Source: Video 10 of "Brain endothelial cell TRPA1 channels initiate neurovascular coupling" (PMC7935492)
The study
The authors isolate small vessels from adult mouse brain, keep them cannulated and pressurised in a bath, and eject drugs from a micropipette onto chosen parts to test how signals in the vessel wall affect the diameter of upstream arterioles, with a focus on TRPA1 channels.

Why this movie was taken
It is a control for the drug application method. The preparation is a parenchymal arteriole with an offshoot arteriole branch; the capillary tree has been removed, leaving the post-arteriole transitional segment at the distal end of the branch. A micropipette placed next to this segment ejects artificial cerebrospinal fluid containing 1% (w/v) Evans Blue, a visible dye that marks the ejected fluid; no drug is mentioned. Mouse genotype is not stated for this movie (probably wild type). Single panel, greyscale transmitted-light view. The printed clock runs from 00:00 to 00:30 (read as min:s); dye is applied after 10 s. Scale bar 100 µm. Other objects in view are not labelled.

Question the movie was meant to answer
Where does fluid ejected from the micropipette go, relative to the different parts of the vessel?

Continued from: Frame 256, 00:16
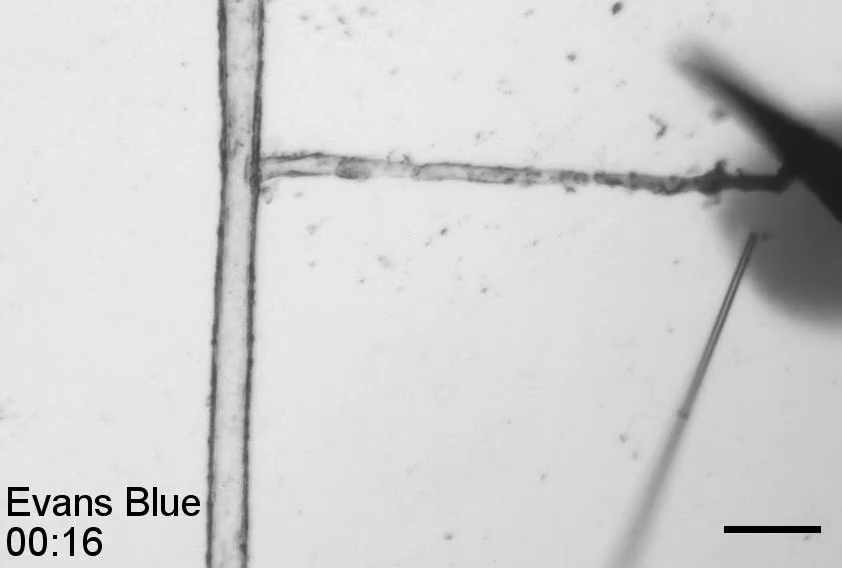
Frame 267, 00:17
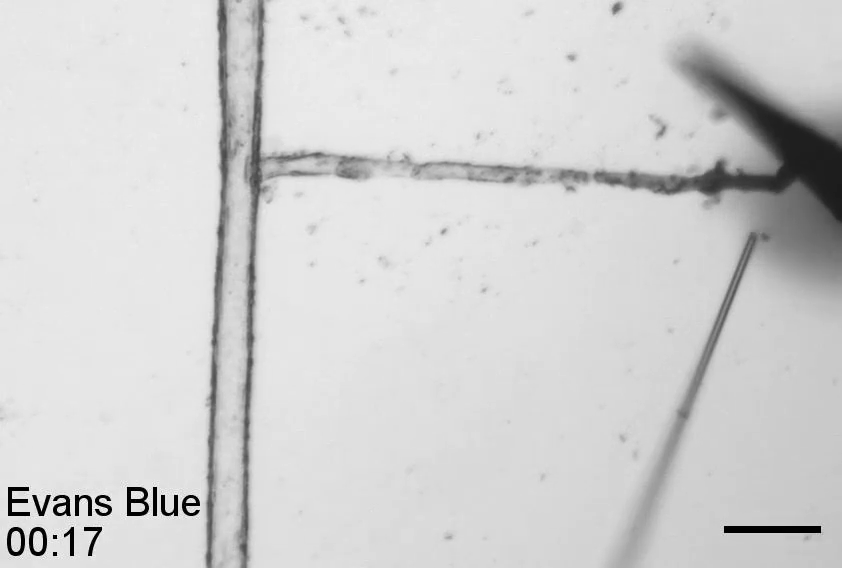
The transitional segment is now being washed clear, probably because ejection has stopped or fallen sharply after about seven seconds. The Evans Blue plume first keeps rocking across the branch. It then pales over a fraction of a second, from the tip outward, and the upstream edge withdraws distally. By 00:17 the dye between tip and segment has lost about half its absorbance, with the denser dye lying farther distally, so little fresh dye seems to be replacing what leaves.

This supports the prediction made at 00:15: bath flow carries fluid away from the segment quickly once the supply falls. Diffusion alone would probably need several seconds to thin a cloud this wide. The fading dye still rocks, which a pulsing ejection could not explain, so the bath itself drives the sway. A drug given this way would therefore surround the segment as a brief pulse, although bound drug could act for longer.

The departing dye does not pass along the branch, and the parent arteriole stays in visibly clear bath. Its width is unchanged, so its smooth muscle shows no response to ejection or its apparent end.

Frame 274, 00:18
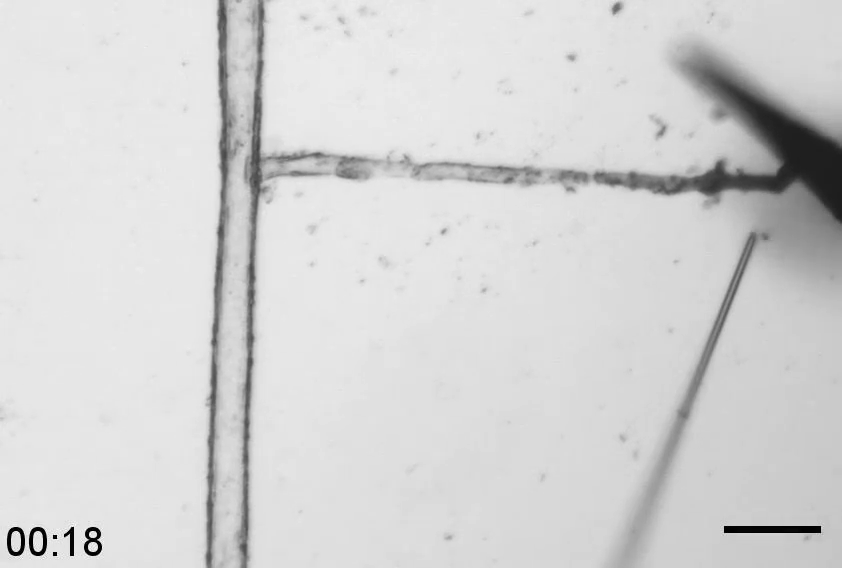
The bath around the transitional segment is still clearing, as the remaining Evans Blue thins and no new puff leaves the tip. At 00:18 the fluid between tip and segment keeps a little under a third of its earlier absorbance. The Evans Blue label disappears at 00:18, about 0.7 s after the fading began, which supports the earlier reading that ejection ended about seven seconds after dye first appeared. The haze rocks with the same rhythm as it fades, although no fresh dye is arriving, so the bath motion does not depend on the jet. Part of what is left lies beside the holding tool, whose out-of-focus shadow may add to it.

Clearance is therefore well advanced within about a second, as expected if bath flow carries dye distally. The segment now looks darker than it did before ejection, but haze above and below it could still account for much of that.

The departing fluid still shows no visible path to the proximal branch or the parent arteriole. The arteriole keeps its width, so its smooth muscle shows no visible response as exposure ends, though a delayed one is still possible.

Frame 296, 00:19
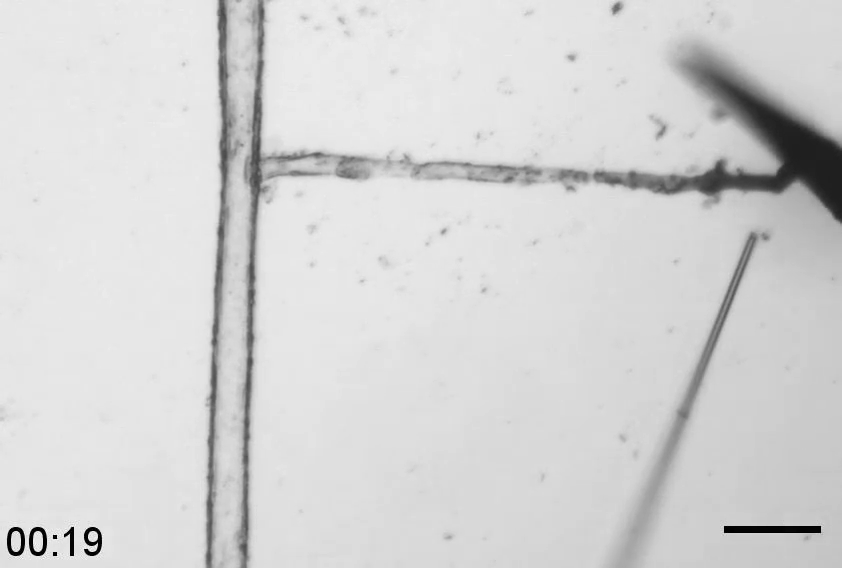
The bath around the transitional segment is now almost clear, about two seconds after ejection apparently ended, with roughly a tenth of the earlier absorbance left. The last Evans Blue haze, beside the holding tool and distal to the tip, pales quickly at first and then more slowly, leaving only a faint shade at the tool's edge. Since most of this haze disappears while the tool stays still, it was mainly dye rather than the tool's out-of-focus shadow. The slower tail probably reflects dilute fluid lingering where the tool shelters it from bath flow.

The segment itself has not cleared with the bath. It still transmits about 20% less light than before ejection, against only about 7% less in the fluid beside it, while the branch farther upstream is unchanged. Some dye has therefore probably stuck to the segment or stayed trapped against it, which is better evidence of contact than the plume's overlap in projection.

No new dye leaves the tip, and the washout sends no visible dye back along the branch, so the parent arteriole has stayed outside the visible plume throughout. Its width is unchanged; a delayed response remains possible.

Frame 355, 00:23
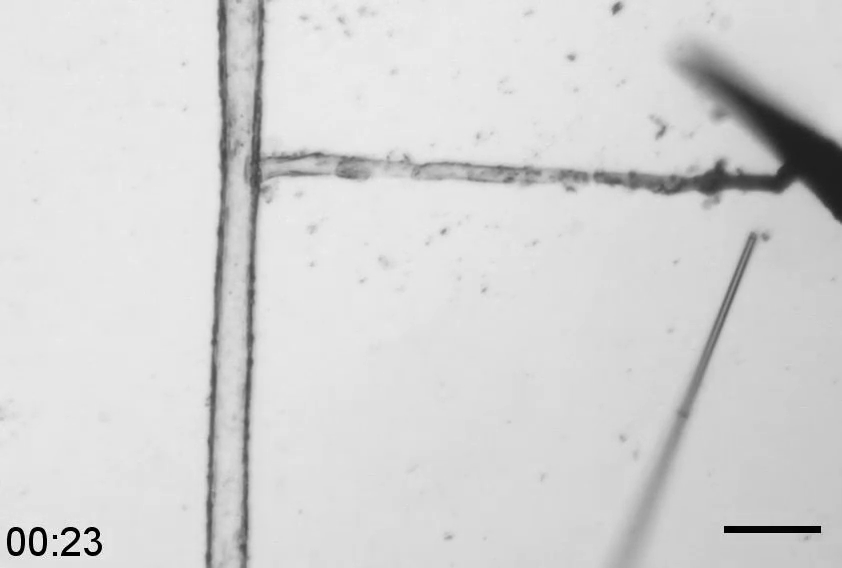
The bath has returned to rest, but the transitional segment stays marked by its exposure. Over these four seconds the surrounding fluid loses most of the last trace of dye, including the shade at the holding tool's edge, which was therefore mainly lingering dilute fluid. The segment still transmits about 14% less light than before ejection, over roughly its last 110 µm, and the darkening follows the tissue's outline. Contraction is an unlikely cause, since the segment's outline has not narrowed. Evans Blue has more probably been retained in or on the wall. Other work finds that the dye binds protein and enters damaged cells (PMC5937594), so this need not show that healthy cells took it up. No Evans Blue leaves the tip, and the upstream branch shows no such darkening.

The parent arteriole keeps its width about 13 s after ejection began and about 6 s after it apparently ended. Conducted dilations usually develop over seconds, so this period is more informative than the first moments of exposure: neither the jet nor the dyed fluid has evoked a visible upstream response. With tone untested, a vessel already relaxed could not show much dilation.

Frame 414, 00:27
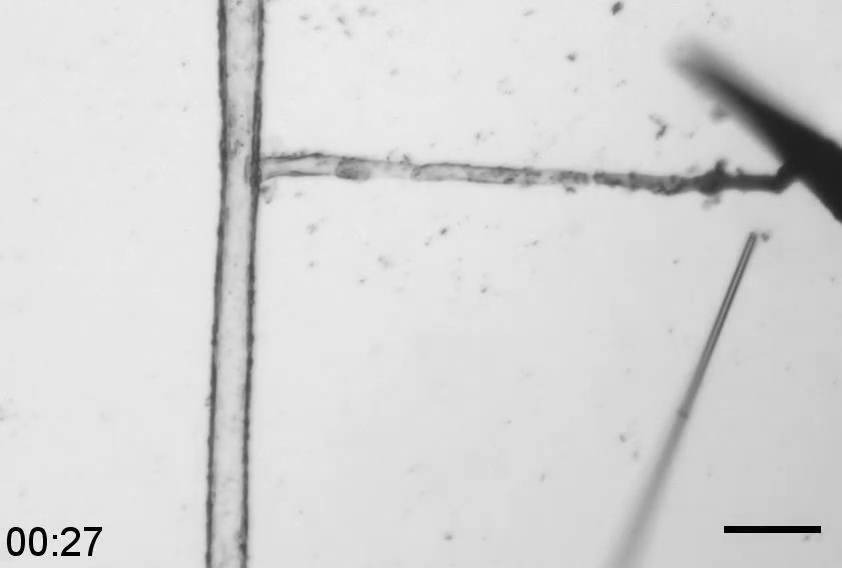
The preparation stays at rest: from 00:23 to 00:27 the bath around the branch remains clear, and no Evans Blue leaves the tip or returns from outside the view. Dye swept distally is therefore not recirculating at a visible concentration, and the pipette is not visibly leaking. The dye held at the transitional segment keeps fading, from about 14% to about 11% less transmitted light than before ejection. It is lost far more slowly than the bath cleared, as expected of loosely bound or sheltered dye, so a drug that sticks in the same way could act for longer than the pulse.

The parent arteriole keeps its width about 17 s after ejection began and roughly 10 s after it apparently ended. In another recording from this study, a TRPA1 agonist ejected onto capillaries began to widen the upstream arteriole within about 2-4 s and widened it by about a quarter at its peak some 10-12 s after application. A dilation of that kind would have been visible by now, so the jet or dyed fluid is less likely to act as an upstream stimulus by itself. Tone remains untested, so a vessel already relaxed could still hide a dilator signal, though a marked constriction should have been visible.

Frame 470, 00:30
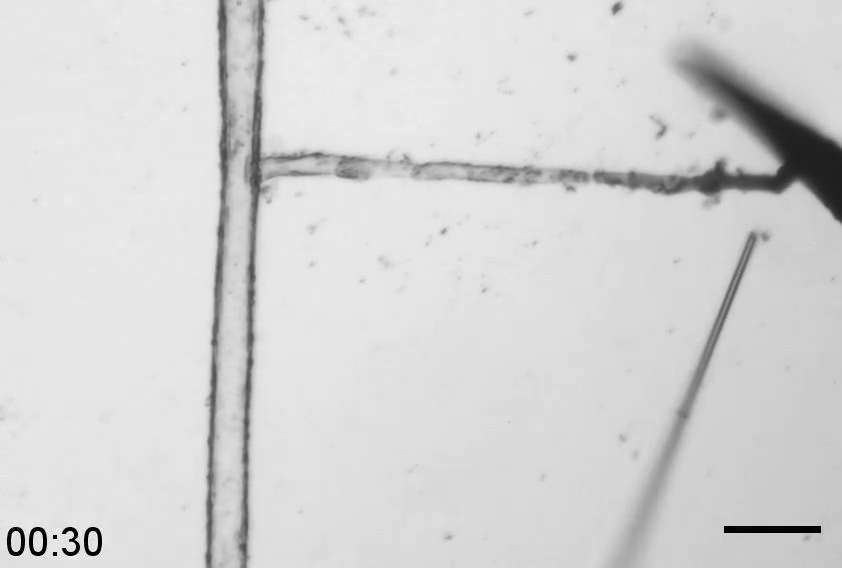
The preparation ends the movie at rest. From 00:27 to 00:30 the bath along the branch stays clear, no Evans Blue leaves the tip, and the parent arteriole keeps its width to within about 1%, now about 20 s after ejection began and roughly 13 s after it apparently ended. The transitional segment alone stays about 9% darker than before ejection, from slowly fading retained dye.

Taken together, the movie shows ejected fluid reaching only the distal end of the branch, leaving over 400 µm of branch and the parent arteriole outside visible dye, then largely washing away distally within about two seconds. The retained dye ends about 70 µm upstream of the tip's level, so the vessel's own staining agrees with the plume's limit. With a drug in the same pipette, an upstream diameter change would therefore most likely reflect a signal carried along the vessel wall, probably through coupled endothelial cells, rather than direct spread. Consistent with that, severing the capillaries from the arteriole diminishes the upstream dilation to TRPA1 agonists (PMC8151290). This is one vessel, however. Evans Blue too dilute to see could have travelled farther, a potent drug could act at such traces, and a small drug molecule may diffuse faster than the dye.

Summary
In brain, arteriolar smooth muscle sets vessel diameter, and other work shows that coupled endothelial cells can carry signals upstream from distal segments. This preparation tests whether ejected fluid stays distal enough to study such signals. From 00:00 to 00:10, the pressurised parent arteriole, about 40 µm wide, was steady in clear bath, while its branch swayed by about 1.4 µm, nearly five times a second as sampled. During 00:10, Evans Blue left the pipette and surrounded the transitional segment, faster than diffusion alone would allow. Until about 00:17 the plume swayed across the branch by 25–30 µm at the branch's own rhythm without spreading far upstream, probably because pulsing bath flow carried dye distally as fresh dye arrived. The bath then cleared by about 90% in two seconds, but the segment itself stayed darker, probably from retained dye that faded slowly. Parent arteriole width stayed within about 1% through 00:30, about 20 s after ejection began. Neither jet nor dye therefore evoked a visible upstream response, although tone was untested, so a relaxed vessel could have hidden a dilator signal.

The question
The ejected fluid goes to the transitional segment and the distal end of the branch, then away distally. At 00:11 and 00:14, Evans Blue lies on both sides of this segment but reaches only about 45–50 µm from the tip toward the parent arteriole, leaving over 400 µm of branch in visibly clear bath. At 00:17 the dye is fading, with the residue distal, and at 00:30 none has returned. Darkening retained along roughly the last 110 µm of the segment, ending about 70 µm upstream of the tip's level, suggests that dye touched the vessel there and not farther up. The movie answers clearly for visible dye in this vessel. It answers only partly for drugs: traces below visible contrast could travel farther, and small molecules may diffuse faster.

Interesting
1. The two sides of the transitional segment receive unequal exposure. The pipette side stays in dense dye, while the far side gets a weaker dose that falls and recovers with each sway but never clears. The sway is clear, but cellular dose and its driver are guesses: pulsatile perfusion or bath vibration. Fluorescent tracer imaged in depth, with perfusion on and off, would test both.

2. The transitional segment keeps dye after the bath clears: about 20% less light passes at 00:19 and about 9% less at 00:30. Dye could be bound to surface protein, inside damaged cells, or trapped in loose tissue. The darkening is fairly certain, its site is not. High-resolution imaging with a membrane-integrity dye would separate these.

3. The parent arteriole shows no visible vasomotion or response to the jet. It may hold steady tone, or be relaxed and passively distended; confidence in either is low. Longer diameter tracking, then a constrictor, a dilator and calcium-free solution, would separate these.

4. A dark oval body in the proximal branch sways with the vessel but does not travel along it, and the distal lumen is unresolved. The body could be trapped cells in a lumen without flow, or a cell on the wall. Luminal dye with endothelial and mural-cell labels would distinguish them.

